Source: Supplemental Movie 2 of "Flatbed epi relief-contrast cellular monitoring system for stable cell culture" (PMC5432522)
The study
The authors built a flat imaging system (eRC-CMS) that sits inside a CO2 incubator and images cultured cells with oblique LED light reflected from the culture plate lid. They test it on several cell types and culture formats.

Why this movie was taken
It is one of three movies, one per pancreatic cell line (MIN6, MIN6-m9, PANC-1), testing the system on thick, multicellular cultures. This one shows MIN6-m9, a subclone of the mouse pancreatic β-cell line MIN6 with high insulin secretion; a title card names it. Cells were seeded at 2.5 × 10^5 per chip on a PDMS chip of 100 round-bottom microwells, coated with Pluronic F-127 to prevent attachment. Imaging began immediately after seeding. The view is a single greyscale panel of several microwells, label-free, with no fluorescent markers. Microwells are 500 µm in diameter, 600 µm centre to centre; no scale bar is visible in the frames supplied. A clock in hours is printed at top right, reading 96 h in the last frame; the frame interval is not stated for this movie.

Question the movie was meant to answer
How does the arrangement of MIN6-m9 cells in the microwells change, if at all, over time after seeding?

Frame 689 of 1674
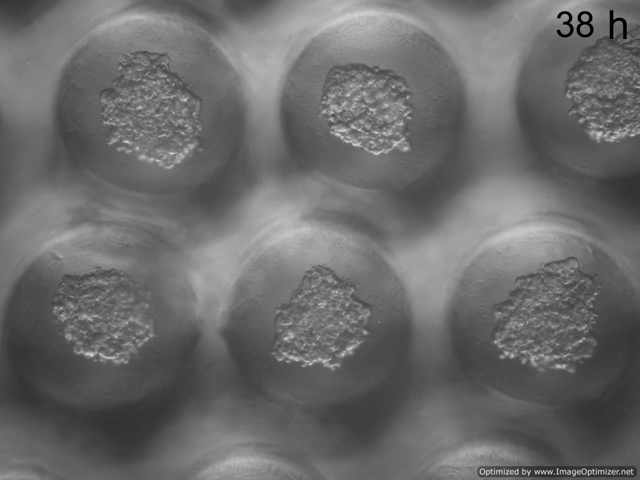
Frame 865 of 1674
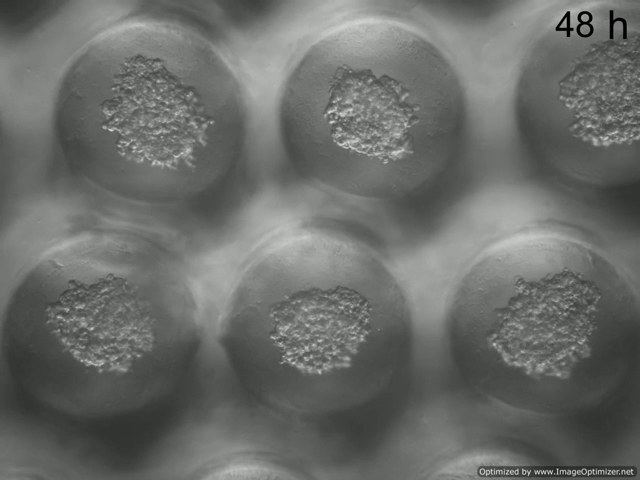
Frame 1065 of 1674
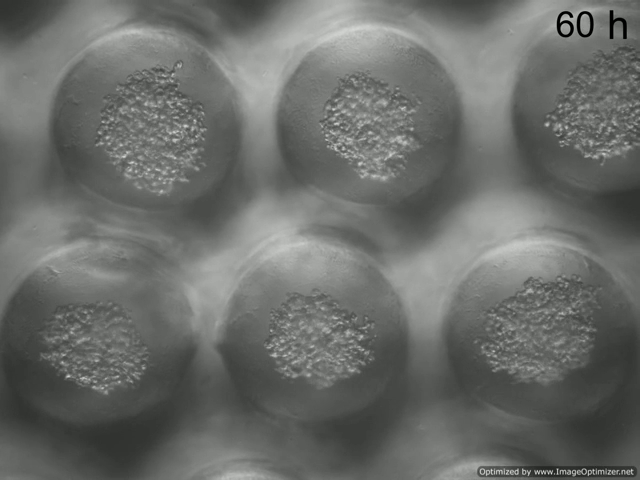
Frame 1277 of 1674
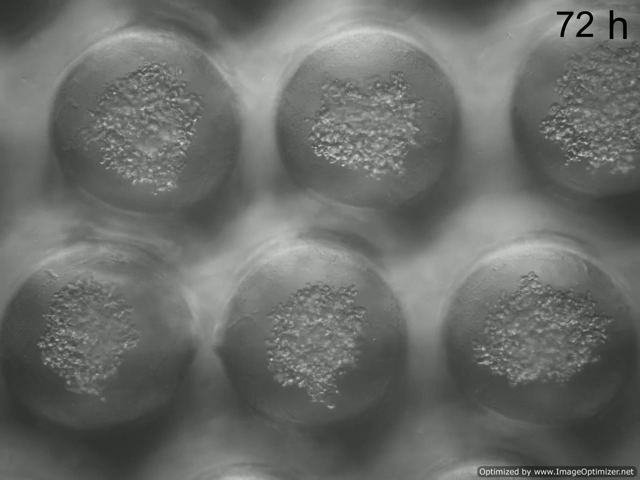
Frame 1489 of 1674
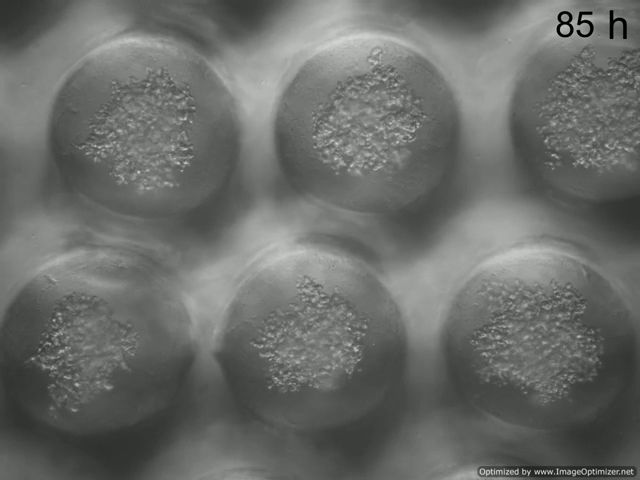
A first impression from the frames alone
Compaction reverses: surface and rim become granular again before the aggregates spread. Seen: from about 20 to 38 h neighbouring cells merge into coarse, fairly smooth bumps. By 42-48 h the rim roughens and small separate units reappear, and by 60-72 h bead-like units and gaps line the edges. In the upper middle well the roughening starts before the clear area gain after 48 h. Every well roughens over a similar period, although the amount of spreading differs. Simple progress toward a spheroid would go the other way. Inference: cells may lose or weaken cadherin contacts, round up for division, or die, perhaps after a shared change in the medium such as nutrient depletion or acidification. The order (texture first, area later) argues against growth pressure alone.

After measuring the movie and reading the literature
MIN6-m9 clusters loosen again after two days
In all five wells filmed, clusters of one insulin-secreting cell line first tightened and then, from about 40 to 50 hours, became bead-like again at their edges, a failure to hold together that the paper itself reports.

First, the limits. The movie is label-free, so cadherin, death, division and medium state are untested; there is one MIN6-m9 chip; focus could be checked in only one of five wells; and the interior test came out equivocal.

MIN6-m9 cells in non-adhesive microwells gather into lumpy clusters in which neighbours are hard to separate. The first reader saw this reverse from about 40 h. I find the reversal at the rim in 5 of 5 wells, not comparably in the other two lines, and already reported by the authors.

Fine-over-coarse texture reads 3.0-3.3 for freshly seeded, separate cells. It falls to 0.88-1.10 at 30 h and returns to 1.53-1.69 at 72 h, so only about a quarter to a third of the loss comes back. In the rim the rise is 1.74 to 1.97-fold. The interior rises less and depends on the baseline, and a central disk rises in only 3 of 5 wells. By eye, beads line the edges by 60-72 h while centres look smooth and blurred.

Focus is an unlikely cause. Debris in one well stays equally sharp from 18 to 66 h as the chip drifts, and blurring lowers the measure. Against this, drift begins at a similar time and a static strip at the bottom loses detail.

MIN6 rims lose fine texture in 4 of 4 wells. PANC-1 rims lose it in 3 of 4 and gain 1.13-fold in one. Among these three movies the effect is confined to MIN6-m9.

The order, texture before area, is weakly supported. The rim leads in 4 of 5 wells at each cut, with one tie at 20% and one reversal at 50%. One well's area change switches sign with the threshold, so it is poor evidence against growth. Some lead is expected because area is still shrinking when the rim changes.

The best explanation is declining cohesion in a weakly aggregating line; its cause is open. The paper states that MIN6-m9 aggregates 'were not able to maintain these structures and subsequently dissociated into single cells', and Supplemental Figure 3 plots the diameter minimum near 36 h and the re-expansion. Left as new are the rim localisation, a texture time course, and two cautions: beads mostly stay attached, and the PANC-1 movie does not show the dissociation claimed in the same sentence. Other papers show line-dependent compaction and loose aggregation after adhesion loss. The finding is real in part but known.

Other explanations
1) Death or blebbing at the rim, perhaps with medium exhaustion (about 20%; may also cause the cohesion loss). For: onset within 39.8-49.0 h in 5/5 wells; contrast falls from about 8-10 to 6-8 by 72 h; no medium change is mentioned in the Methods section read. Against: MIN6, seeded at the same number on the same chip type, stays smooth in 4/4 measured wells. Untested: viability. 2) Division or mitotic rounding pushing beads out (about 10% as main cause). For: area re-expands in most wells; diameter rises. Against: rim precedes area in 4/5 wells at either cut; MIN6 diameter also rises slowly without roughening. The BL well is only weak evidence against, since its area change has opposite signs at different thresholds. 3) Focus, tilt or drift (about 5%). For: drift starts at about the same time and absolute detail in the bottom strip falls. Against: TL debris stays sharp, blur lowers rather than raises the ratio, and beads are plain by eye. 4) Flattening of the pile so more rim cells are resolved: not separable without z-stacks; overlaps all of the above.

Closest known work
Nearest: PMC5432522, the source (opened): same event from the same experiment. Left as new: only rim localisation, a texture time course in 5 wells, and a weak hint on order. PMC9731603 (opened, passages): MIN6 compaction completed by day 4, 1.1B4 loose; same kind of line-dependent compaction, no reversal in the passages read. PMC5773514 (opened, passages): colon sublines lacking E-cadherin, alpha-catenin or P-cadherin form loose assemblages; makes adhesion loss plausible, but those cells never compact. PMC3769301 (opened, passages): Panc-1 forms stable rough spheroids in concave PDMS wells; different chip and coating. PMC4795703 and PMC3616144 (not opened, search openings only): MIN6 clone 4 and insulin secretion.

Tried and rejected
First segmentations leaked onto well walls and were replaced. Checks gave no output; a check crashed after its onset table, whose whole-mask texture lead (5/5 wells) was superseded by the rim-only result (4/5). Central-disk texture gave no consistent effect and is kept as a negative. Hull-based perimeter was unusable in low-contrast controls; perimeter ratio gave inconsistent onsets (29-55 h at the 20% cut) and was not used for order. Drift from the bottom strip disagrees in sign with template tracking; tracking was preferred for its high match up to 66 h. The BM-dot and wall-top templates failed. BL after about 80 h is unreliable. Rim texture was measured at one threshold only. My first draft said PANC-1 had no rise in 4/4 wells, that the interior had no consistent rise, and that BL roughens without area gain; the numbers do not support these as worded and they are corrected here.

